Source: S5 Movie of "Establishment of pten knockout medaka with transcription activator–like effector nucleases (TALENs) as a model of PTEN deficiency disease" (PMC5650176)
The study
PTEN is a phosphatase that opposes PI3K-AKT signalling. Medaka fish have two PTEN genes, ptena and ptenb. The authors mutated both, bred double-knockout (ptena-/- ptenb-/-) embryos, and tested what inhibitors of the PI3K-AKT pathway do to them.

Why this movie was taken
It belongs to a set looking at vessels and blood flow in wild-type, untreated double-knockout and drug-treated double-knockout embryos. This one is a single double-knockout embryo given 15 µM LY294002, a PI3K inhibitor, for 48 h beginning at 48 hours post fertilization. Eggs were rubbed with sandpaper before treatment to partly remove the egg envelope. The view is a single panel of transmitted light, apparently without any fluorescent marker, so colours are natural. Age at filming is not stated for this movie; no clock or scale bar is visible in the frames supplied, and the frame interval is not given.

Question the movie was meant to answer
In a double-knockout embryo treated from 48 h, what is the state of the vessels, including the Cuvierian duct on the yolk sac, and is there any movement of blood cells or heart?

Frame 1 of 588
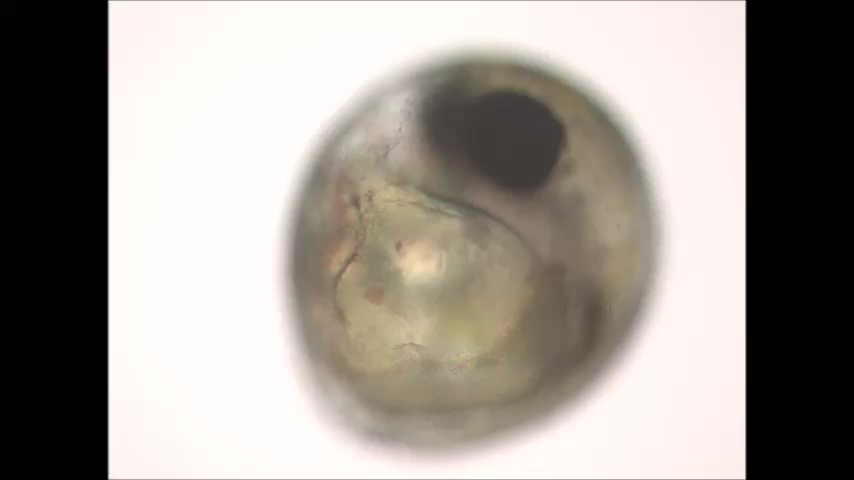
This is a medaka embryo that lacks both PTEN genes, curled around its yolk inside the partly abraded egg envelope. The pigmented eye marks the head, and beside it lies the yolk sac, probably with a refractile oil droplet showing through. Normally the heart, lying under the head on the yolk, pumps blood through the body, and the Cuvierian ducts return it across the yolk surface to the heart's inflow end.

PTEN removes the 3-phosphate from PIP3, the lipid PI3K makes to activate AKT. Without PTEN, AKT is overactivated, which can disturb how endothelial cells form tubes. LY294002 cuts PIP3 production upstream, so the experiment asks whether 48 h of it lets these vessels form and carry blood.

The embryo has made retinal pigment and probably haemoglobin, since a blood-like tint lies along the yolk margin below the head and in a compact patch over the yolk. A narrow, dark-speckled track curves along that margin; it may be a Cuvierian duct lined with pigment cells, though a fold of the yolk membrane could look similar. The compact patch could be pooled blood. A single frame cannot show whether blood flows or the heart beats; the test is whether the tinted regions move or change rhythmically.

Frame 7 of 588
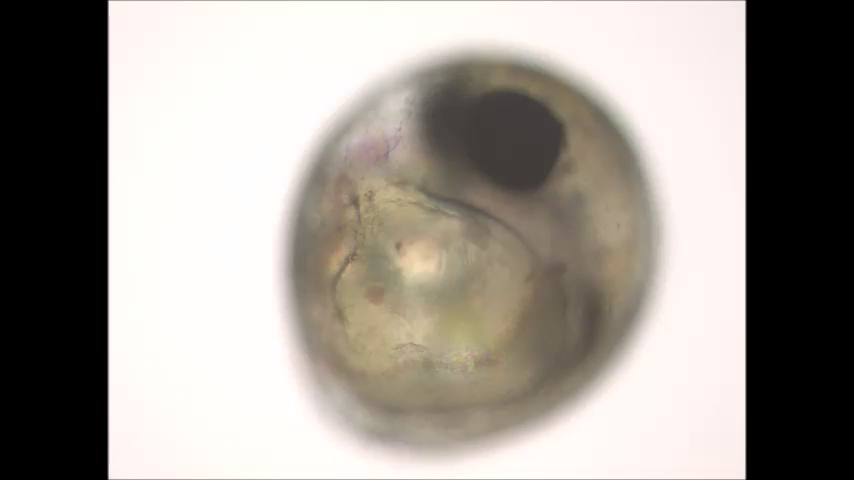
The embryo gives its first hints of movement, in two places where blood should be moving. The tissue in front of the head, where the heart could lie on the yolk, takes on a tint it did not have, and the fine grains along the far yolk edge rearrange while the smooth yolk and the body beside them stay the same. The camera records its colours one after another, so tissue that moves between exposures becomes tinted; in the wild-type movie of this set the beating heart is tinted in just this way. I therefore read the new tint as probable heart movement, and the grains as possible blood cells in a yolk vessel.

The compact reddish patch on the yolk and the pigment-speckled track keep their positions. The interval is too short to show a rhythm or a direction of flow.

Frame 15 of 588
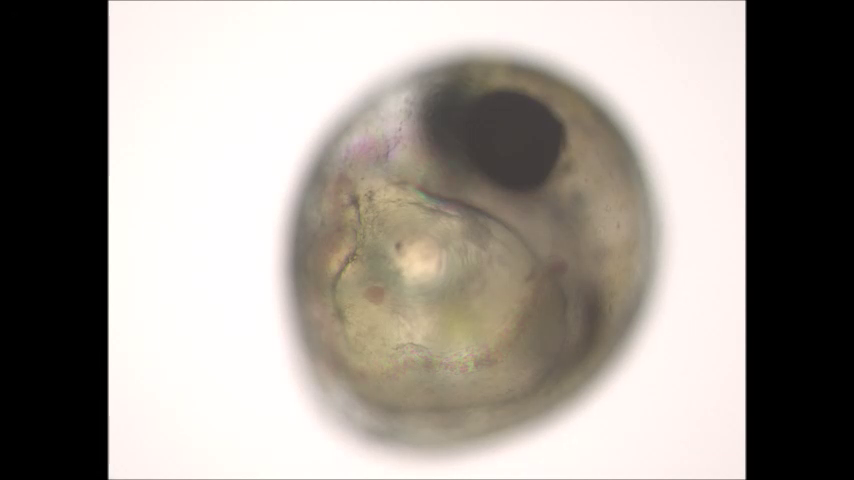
The embryo's yolk margin beneath the eye now gains a coloured fringe, which probably means that the yolk surface there is being moved by the heart above it. The tint in front of the head persists, but only one or two new exposures fall in this interval, so its persistence does not argue against a chamber filling and emptying. For the same reason the grains along the far yolk edge look unchanged: too little has been newly recorded to show whether they move.

The compact patch keeps its outline and its place beside the oil droplet, and the pigment-speckled track neither widens nor narrows. A static patch need not be stagnant blood, since a fixed pigmented spot would look the same. These frames cannot yet separate a beating heart from a single twitch of the body wall.

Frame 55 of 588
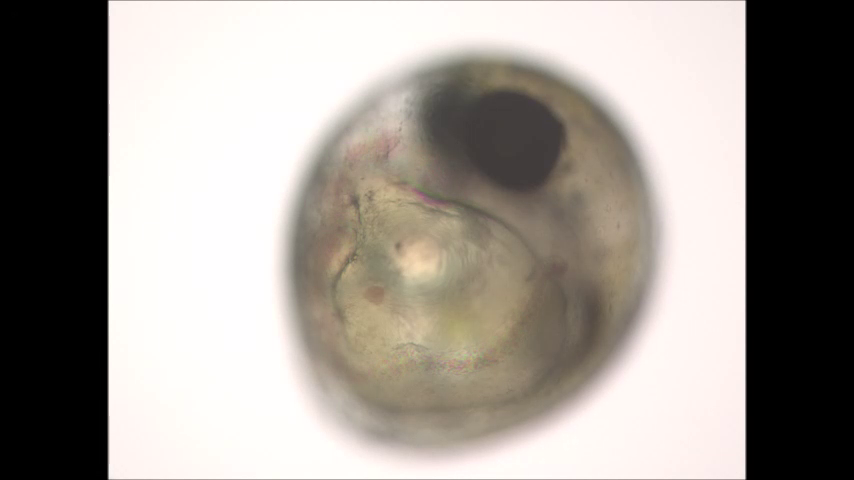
The embryo shows clearer local movement, probably from a beating heart, together with blood cells that change places along the far yolk edge. The fringe on the yolk margin below the eye reverses and strengthens, and the tissue between head and yolk changes tint, while the eye's sharp edge stays clean. Because the camera takes its colours in sequence, moving tissue fringes and still tissue does not, so this pattern points to motion beneath the head rather than to an error across the whole picture.

The grains along the far yolk edge are rearranged, whereas the texture of the smooth yolk and of the body is almost exactly preserved. Blood cells passing through a yolk vessel would do this. Their direction cannot be told from so few exposures. The compact patch and the pigmented track stay where they were. A repeat of the reversal would establish a rhythm.

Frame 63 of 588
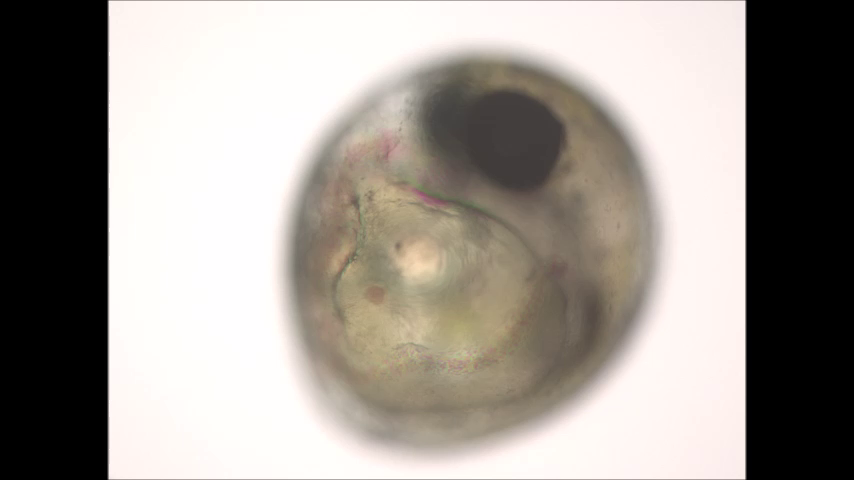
The embryo's heart region probably keeps moving, although little new is recorded in this short interval. The tissue in front of the head becomes more strongly tinted near the eye, and the fringe on the yolk margin extends with the same polarity. Both step together at a new exposure, as neighbouring parts pulled by one heart should. The pigment-speckled track now carries a faint fringe as well, so it is not a still reference: its pigment cells probably lie on or beside a vessel or wall that moves with the heartbeat.

The grains along the far yolk edge appear almost unchanged, but the exposure in which they show best has not been renewed, so this is not a pause in flow. The compact patch stays fixed. No full cycle has been seen yet, so I cannot call this a rhythm.

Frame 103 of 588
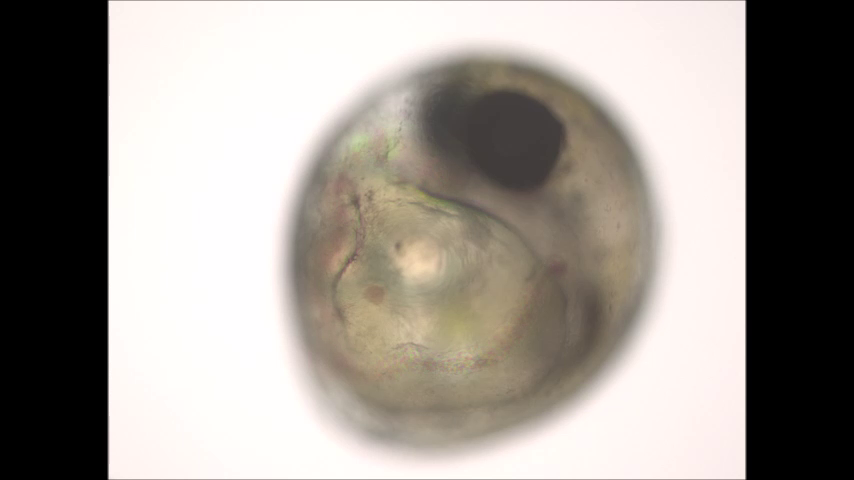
The embryo's heart region changes state: the outer part of the tissue in front of the head pales, as a chamber would when it loses blood. In the same stretch the fringe on the yolk margin flips, and the area of the pigmented track and the reddish streak beside it darkens. The heart pales while the streak darkens, so the two change in opposite senses, as expected if blood collects in a vessel leading to the heart while that chamber is emptied.

The change is recorded in one exposure and not in the others, which explains the odd tint: the camera catches each colour at a different moment of the beat. The grains along the far yolk edge are again replaced while the smooth yolk and body keep their texture, so blood cells are probably moving there. The compact patch keeps its tint and outline.

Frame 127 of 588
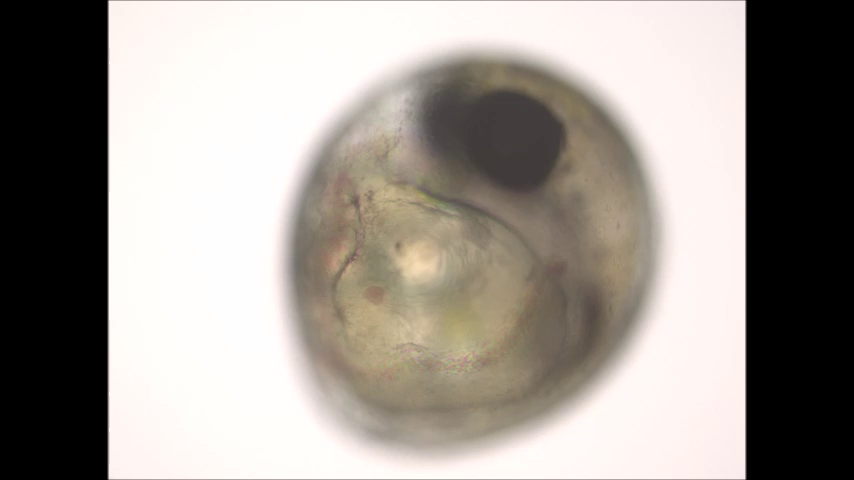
The embryo's heart region darkens again after its brief paling, as a chamber refilling with blood would, and the streak beside the pigmented track starts to recover in the opposite sense. The fringe on the yolk margin keeps its polarity. Heart and margin need not change in the same frame, because different parts of a heart and its surroundings move at different points of the beat.

The far yolk edge gives independent evidence of moving blood. Its grains are replaced from one exposure to the next, but stay inside a curved band that continues up the yolk's side, while other fine textures are preserved. Compression should not single out this band and spare equally fine pigment elsewhere.

The compact reddish patch stays fixed. A similar fixed spot lies beside the oil droplet in the wild-type embryo of this set, whose heart beats vigorously, so it is poor evidence of stagnant blood.

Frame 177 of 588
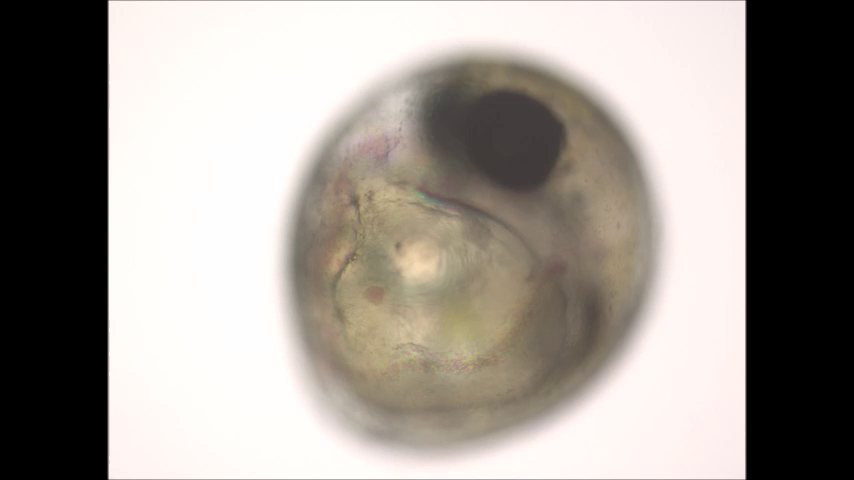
The embryo's heart now completes a recorded cycle: the tissue in front of the head returns to the tint it had near the start, about 156 frames earlier, and the fringe on the yolk margin follows its own sequence. Each colour exposure shows the paling in turn, about a third of a cycle apart, though successive exposures are only about 8 frames apart. A truly slow movement would not jump so far between exposures, so the slow cycle is a strobe effect of a faster regular heartbeat. A beat of about 21 frames fits best, with about 13 also possible; without a frame interval it cannot be given per minute.

Blood cells in the far yolk band shift along it by about a tenth of an eye diameter between exposures, from behind the head around the yolk. That is the expected course of a Cuvierian duct toward the heart. The compact patch stays fixed.

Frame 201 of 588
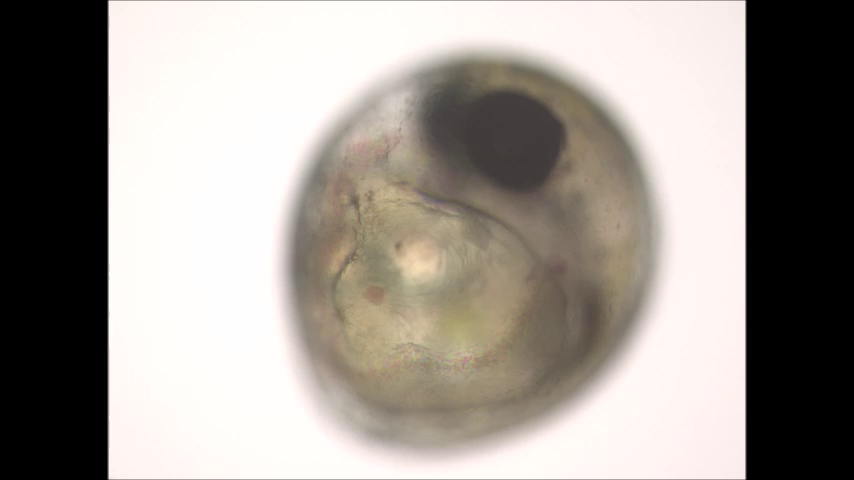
The embryo's heart continues through the next part of its recorded cycle. The tissue in front of the head loses the tint of its last pale phase, then the yolk margin below the eye loses most of its fringe. The two follow one another, as parts moving at different points of one beat would. The dark strand beside the tissue stays roughly in place, so it probably marks pigment on or over the heart rather than a wall that swings widely.

Blood cells along the far yolk edge are again exchanged, while the yolk, body and compact patch keep their texture. The circulating blood is therefore in this curved band, which is the better candidate for the lumen of the Cuvierian duct than the dark pigmented line alone. The line keeps its course and probably marks pigment cells along the duct's wall nearer the heart.

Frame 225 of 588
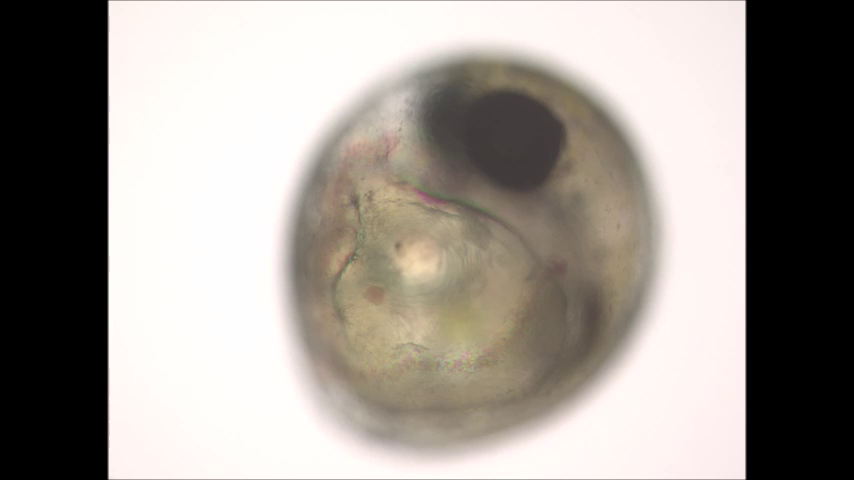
The embryo's heart pulls on the yolk surface again. The margin below the eye regains a strong fringe, the pigmented track gains one, and the tissue in front of the head brightens in another exposure, all while the eye's edge stays clean. The same combination appeared about one recorded cycle earlier, near frame 63, so it belongs to the repeating heartbeat rather than to a single twitch. Its apparent persistence only reflects the slow renewal of each exposure.

Blood cells in the far yolk band continue to change places, while the texture of the yolk and the compact patch is almost perfectly preserved. The heart is therefore beating in an embryo whose yolk vessel carries moving blood, and the pigmented track keeps its calibre as part of that moving inflow region.

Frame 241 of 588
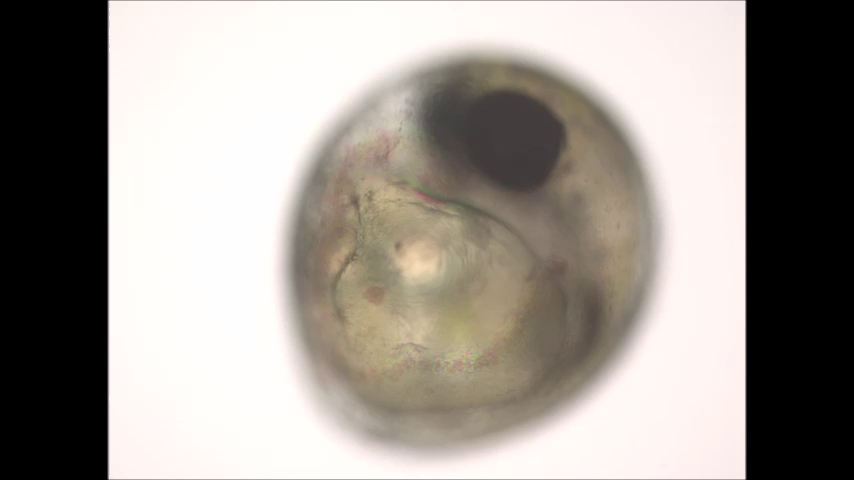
The embryo's heart region moves on slightly in its cycle, with the fringe on the yolk margin weakening and the track losing most of its own. This short interval brings only a couple of new exposures, so the small change is not a pause of the heart. The grains along the far yolk edge look nearly fixed for the same reason, and flow there should not be read as having stopped.

The second reddish patch, at the margin behind the eye, turns browner without changing shape. This happens when the whole picture is refreshed by the video, so it reports neither filling nor drainage. The patch lies where the curved band reaches the head, so it may mark the start of the yolk vessel, but its tint alone cannot show that. The patch beside the oil droplet keeps its tint and outline.

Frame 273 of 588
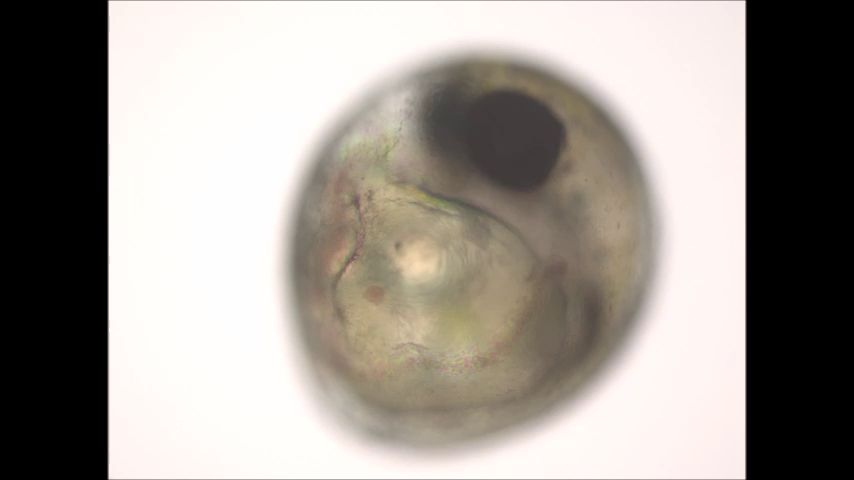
The embryo's heart pales again in front of the head, in the same exposure as around frame 103, while the fringe on the yolk margin reverses and the streak beside the pigmented track darkens. This is the second time that the heart and the streak change in opposite senses, about one recorded cycle apart. A chamber emptying while blood gathers in the vessel that feeds it would produce this, and the regular recurrence now supports a heartbeat well. No column needs to advance visibly along the streak, because the limb near the heart fills and empties in place at this resolution.

Along the far yolk edge about half the grain pattern is replaced, while still tissue keeps nearly all of its own, so blood cells continue to pass. The patch beside the oil droplet stays fixed, outside this movement.

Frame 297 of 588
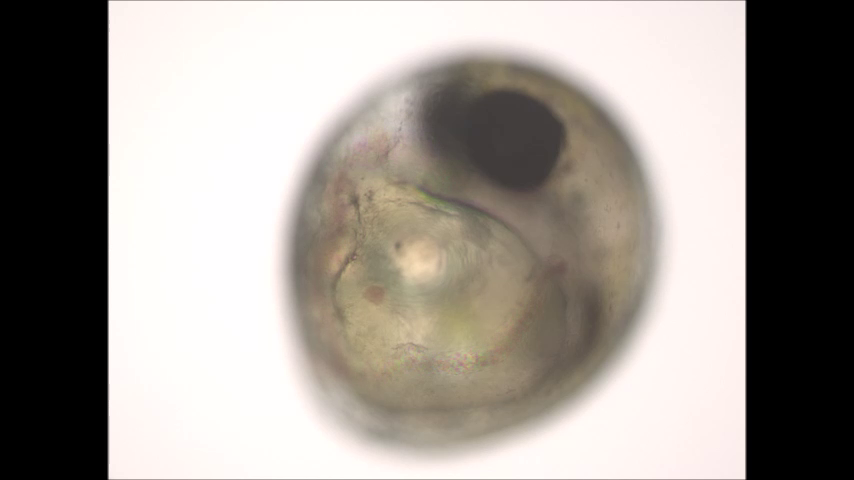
The embryo's heart darkens again as its pale phase ends, and at the same time the track and the reddish streak beside it lighten and lose their fringe. The two therefore reverse together, in opposite senses, as chamber and inflow would when blood passes from one to the other. The upper part of the streak stays tinted, so it is not drained completely.

The yolk margin below the eye keeps its polarity, as it did at this point of the previous cycle. This delay is itself part of the repeating pattern: neighbouring parts of the region reach their turning points at different times.

Blood cells along the far yolk edge are exchanged once more, with the yolk and the patch beside the oil droplet unchanged. The pigmented track shows no dilation.

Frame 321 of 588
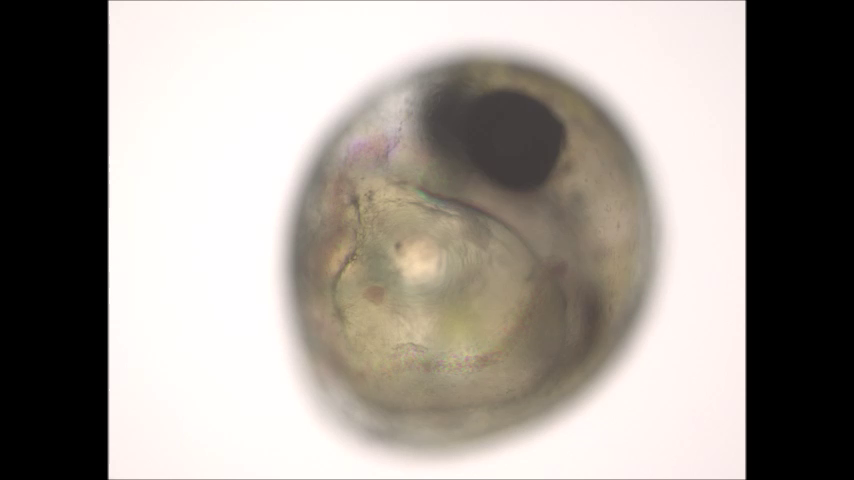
The embryo's heart reaches for the third time the state seen near the start and around frame 177: the tissue in front of the head, up to the fine dark strand, pales in the same exposure as before. The recurrence at nearly equal intervals fits a regular heartbeat caught by a slower camera, without obvious missed beats, although sampling this sparse could hide a small irregularity.

The fringe on the yolk margin shifts hue over the same stretch without reversing fully. Along the far yolk edge the grains become fainter, but they are also rearranged, so the change is not a simple fading in place; fewer or less focused blood cells may have been caught in these exposures. The patch beside the oil droplet and the pigmented track keep their shape and course.

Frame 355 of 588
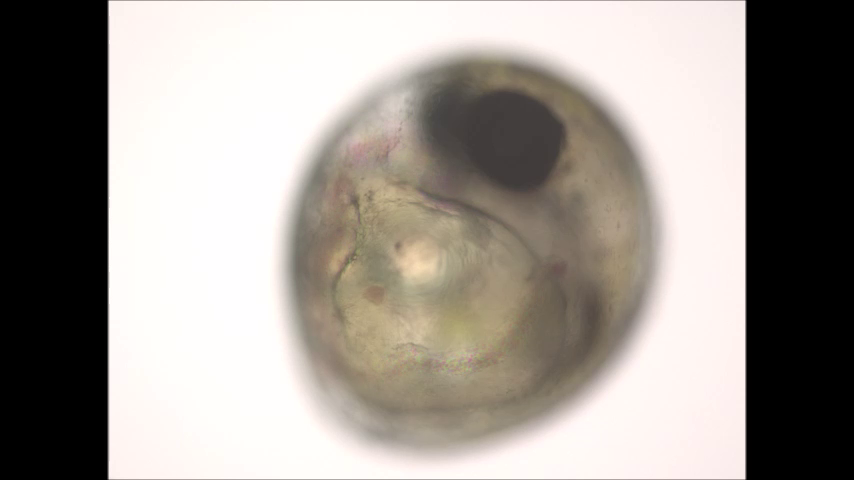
The embryo's heart leaves this pale phase and moves toward the next, and the margin's fringe shrinks and begins to reverse just afterward, in the order seen one cycle earlier. The tissue under the eye also changes tint. It lies next to the heart and its changes differ in timing, so it may belong to another chamber or to tissue that the heart pushes aside; the chamber boundaries are not sharp enough to decide.

The grains along the far yolk edge are strong and newly arranged. Averaged over successive exposures, cells shift along the band in one sense, from behind the head around the yolk, with no matching shift in reverse. This favours net flow over blood merely rocking against a blocked circuit. The patch behind the eye changes tint too unreliably to use, and the patch beside the oil droplet stays fixed.

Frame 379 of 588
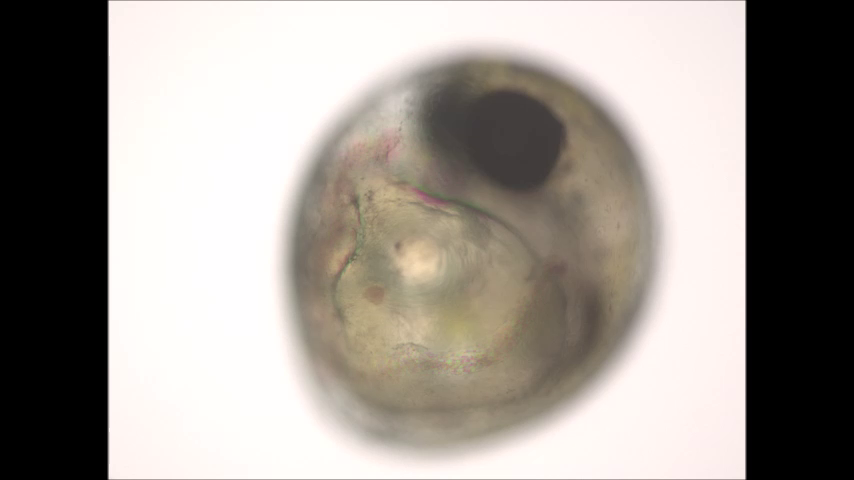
The embryo's heart pulls the yolk surface beneath the head again: the yolk margin gains a strong fringe, the pigmented track a fainter one, and the tissue in front of the head brightens beside its dark strand. The same set appeared near frames 63 and 225, so it marks a recurring point of the heartbeat and not an isolated twitch. The eye's edge, which the heart does not move, stays mostly clean.

Blood cells along the far yolk edge are replaced again, while the yolk texture and the patch beside the oil droplet are preserved. A heart that beats while cells are carried along the yolk vessel shows that part of the circuit is open. The track itself neither widens nor narrows visibly, and single cells are not resolved beside it.

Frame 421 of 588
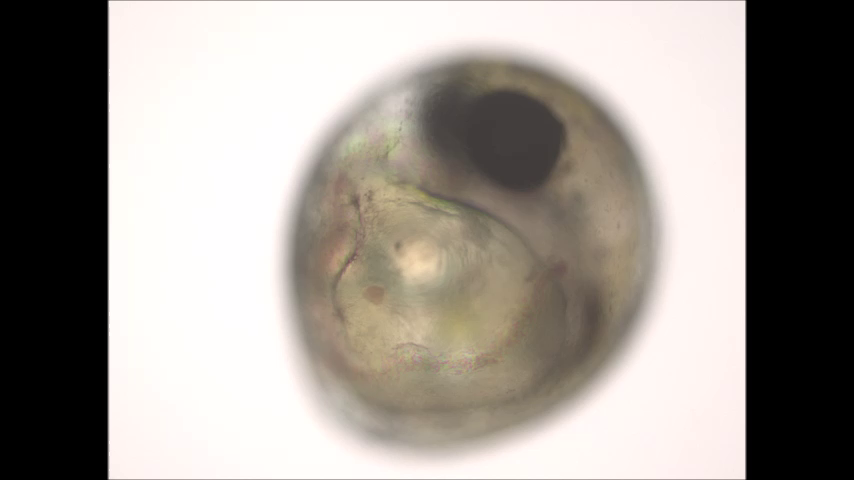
The embryo's heart pales in front of the head for the third time in the same exposure, after frames 103 and 273, and again the track and the streak beside it darken as it does so. The margin below the eye reverses its fringe late in the interval. Three matching recurrences, each with the heart and the inflow limb changing in opposite senses, make a working heartbeat much more likely than drifting colour error.

About half of the grain pattern in the far yolk band is replaced, so blood cells keep moving. They appear as grains in the part of the band facing the viewer; toward the heart the band is blurred and shows a pulsing tint instead. The patch beside the oil droplet stays put through all of this, as a pigment spot or a clot outside the flow would.

